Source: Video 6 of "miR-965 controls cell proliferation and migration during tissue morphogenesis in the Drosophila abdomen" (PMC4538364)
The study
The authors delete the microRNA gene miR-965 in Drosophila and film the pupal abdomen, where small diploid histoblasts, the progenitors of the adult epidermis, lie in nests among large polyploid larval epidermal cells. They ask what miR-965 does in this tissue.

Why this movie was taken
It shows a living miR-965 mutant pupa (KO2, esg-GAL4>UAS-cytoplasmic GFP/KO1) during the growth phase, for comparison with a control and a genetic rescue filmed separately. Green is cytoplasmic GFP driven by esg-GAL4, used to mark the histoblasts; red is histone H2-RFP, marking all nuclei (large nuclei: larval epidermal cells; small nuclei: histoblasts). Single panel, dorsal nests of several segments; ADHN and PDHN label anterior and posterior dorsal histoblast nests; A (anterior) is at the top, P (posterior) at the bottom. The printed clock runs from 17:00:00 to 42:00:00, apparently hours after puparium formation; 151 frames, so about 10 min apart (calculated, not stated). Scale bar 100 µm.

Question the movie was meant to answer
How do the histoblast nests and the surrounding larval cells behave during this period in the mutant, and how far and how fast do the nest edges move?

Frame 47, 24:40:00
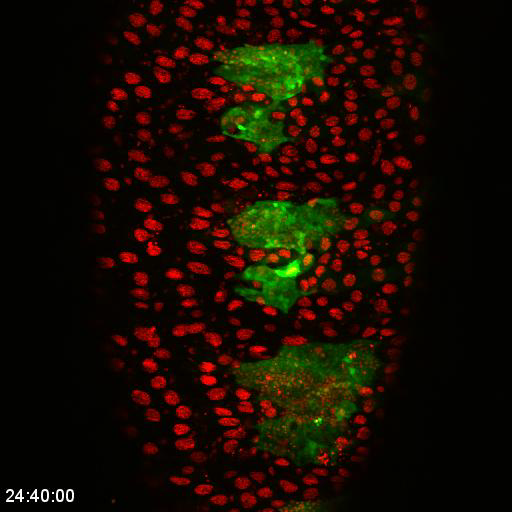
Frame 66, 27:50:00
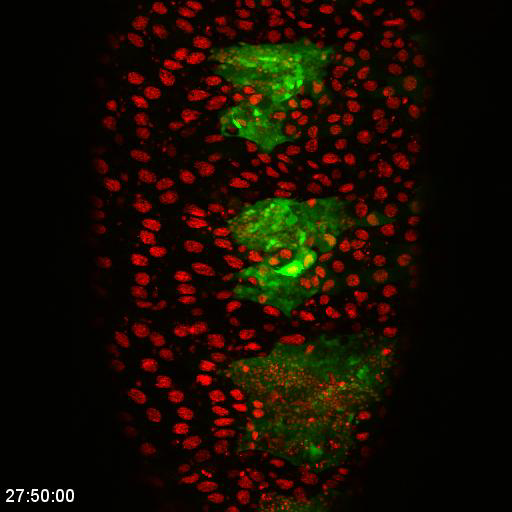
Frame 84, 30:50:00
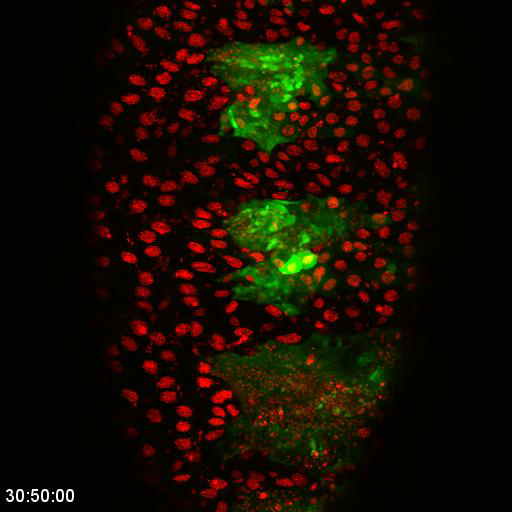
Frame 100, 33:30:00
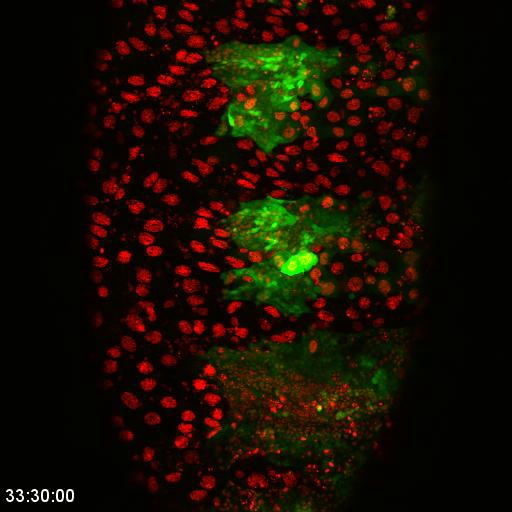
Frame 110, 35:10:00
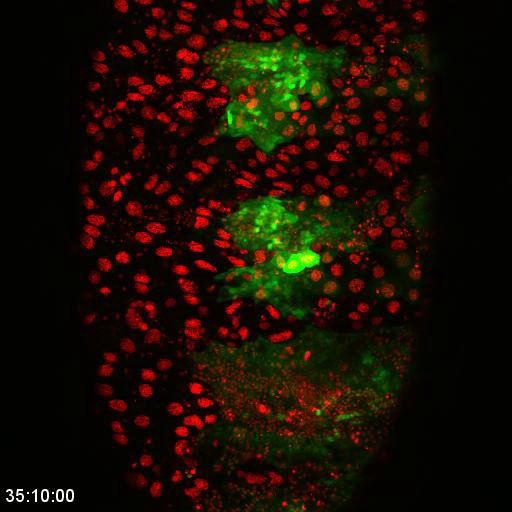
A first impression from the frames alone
GFP-bright larval cells may share cytoplasm: neighbours brighten in sequence, form one mass, then separate with a thin bridge. Seen: one large-nucleated cell is bright from the start. An adjoining larval cell climbs to equal brightness between about frames 39 and 84. The two then look like one rounded mass (frames 91-112), and a third nucleus on its edge later becomes bright too. From about frame 121 the mass is lobed, and its lobes end joined by a thin GFP-filled bridge. Inference: stepwise gain among touching cells, with no clear boundary between them, would fit larval cell fusion or an open bridge passing cytoplasmic GFP. Independent switching-on of esg-GAL4 is a simple alternative, and overlap in projection could hide boundaries. The donor is not obviously diluted as its first neighbour brightens, which weighs against simple mixing unless synthesis continues. Established: larval and adult Drosophila epidermal cells can form syncytia around wounds.

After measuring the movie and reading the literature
Bright larval cells touch without sharing green cytoplasm
In one miR-965 mutant pupa, two large larval skin cells beside an already bright one slowly turned green, but each stayed clearly dimmer than it for about nine hours or more, so freely shared cytoplasm is unlikely and separate switching-on of the reporter fits better.

Larval epidermal cells normally die as histoblast nests spread; in the miR-965 mutant some persist at the seam between nests. In Video 6 several of these turn green, although the reporter was chosen to mark histoblasts. The first reader asked whether one bright cell feeds cytoplasm to its neighbours.

What cannot be tested comes first. There is no membrane marker, no exchange experiment and no transcription readout, and the green channel is clipped in the brightest cell. One count also favours some role for contact: among four initially dark larval nuclei near bright cell A that could be tracked to frame 101, the two that became strongly green are the two touching it.

The brightening is real. Neighbour B rises from 4 to 245 between frames 1 and 81, and neighbour C from 4 to 221 by frame 131, smoothly and from well before frame 39. Late in the movie A and B become lobes joined by a narrowing bright neck.

Open sharing does not fit. A stays brighter than B by more than 20 levels in 53 of 54 frames, nine hours, and brighter than C in 101 of 102 measured frames. In wounded pupal epidermis, true fusion evens out GFP within minutes. From about frame 93 the A-B boundary disappears in 33 of 34 frames, but only when both cells have reached the display ceiling, so that merging is uninformative.

Similar rises occur without a saturated larval neighbour: two cells in segment 1, reaching 241 and about 134, and two hand-picked cells in Video 9, where String is overexpressed, reaching 194 and about 53. The segment 1 cells do border green nest, so fusion with histoblasts is not excluded for them. The one control movie shows no such gain.

I therefore favour each cell making its own reporter, perhaps prompted by contact or a nest signal, at about 80%. That cause is inferred. A very slow pore, or a late opening after clipping, remains possible, and the neck may be either an open bridge or two adhering processes.

The paper already reports that large polyploid cells gain GFP after touching the nests, and offers induction or fusion with histoblasts. Its migration-speed plot and the author-response images do not address this. What remains is small: for two cell pairs in one pupa, a long-lasting brightness step argues against free cytoplasmic mixing between larval cells.

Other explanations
1. Open A-B or A-C bridge or fusion causing the brightening: about 3%. For: contact, 2 of the 2 strong risers near A touch A, bright neck. Against: steps in 53/54 and 101/102 frames.
2. Very slow transfer through a tiny or intermittent pore: about 7%. For: gradual rise; risers touch A; A's loss hidden by clipping. Against: B's slope does not fall as the visible step closes (weakened by clipping), and similar rises without a saturated larval neighbour.
3. Larval cells fusing with GFP-positive histoblasts (authors' option 2): about 7%. For: S1, S2, B and C all lie by a nest. Against: smooth rises without jumps, and 2 Video 9 cells apparently among dark larval cells. Contact history with histoblasts was not scored.
4. Overlap in projection or light spill: about 3% as the main cause, but contributes, especially to C. Against: B's nucleus is brighter than the interface (f68: 201 against 162).
Add-on, not exclusive: late A-B opening after f93, about 5%; no boundary in 33 of 34 frames but both clipped, and the cells later part.
Red bleed-through rejected: cell H has red about 150, green 3-13.

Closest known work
Nearest: PMC4538364, the source itself (opened). Same: large larval cells gain GFP at mutant nests; induction or fusion already proposed. Left as new: only the measured persistence of the brightness step for two cell pairs in Video 6, and the late neck.
PMC13597085 (passages opened): real fusion in wounded pupal notum; GFP mixes by 2 min to a consistent level. Differs: here steps last hours, without a deliberate wound.
PMC13615693 (term search only, no match for esg or fusion): larval cell survival under Hippo changes.
Not opened, seen in search only: PMC7860123 (wound-induced syncytia, adult epithelium); PMC3314956 (larval cell migration).

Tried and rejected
Went against or weakened my reading: strong risers near A are the two touching it, 2 of 4 tracked; nuclear step gone in 0 of 14 frames f78-92 and no drop in 33 of 34 frames f93-126; at f52 the A-B edge (6.2 px) was wider than A's outer edge (4.8), and clipping artificially sharpens the edges at other frames, so edge sharpness is no longer used as evidence; Video 9's second cell plateaus at about 53, a weak match to B. My earlier statement that the step lasted to f91 is narrowed to f77 for A-B.
Uninformative: dilution of A (clipped). Automatic large-nucleus counts across movies mix in merged histoblasts and differ in background, so are not used for frequency. Tracks of D, E, E2 jump after about f81 and were dropped; B's track is lost at f141. Neck search before f136 fell outside the pair. Frame 1 has a different black level, so part of the f1-11 rise may be display. Video 11 was viewed, not scored.

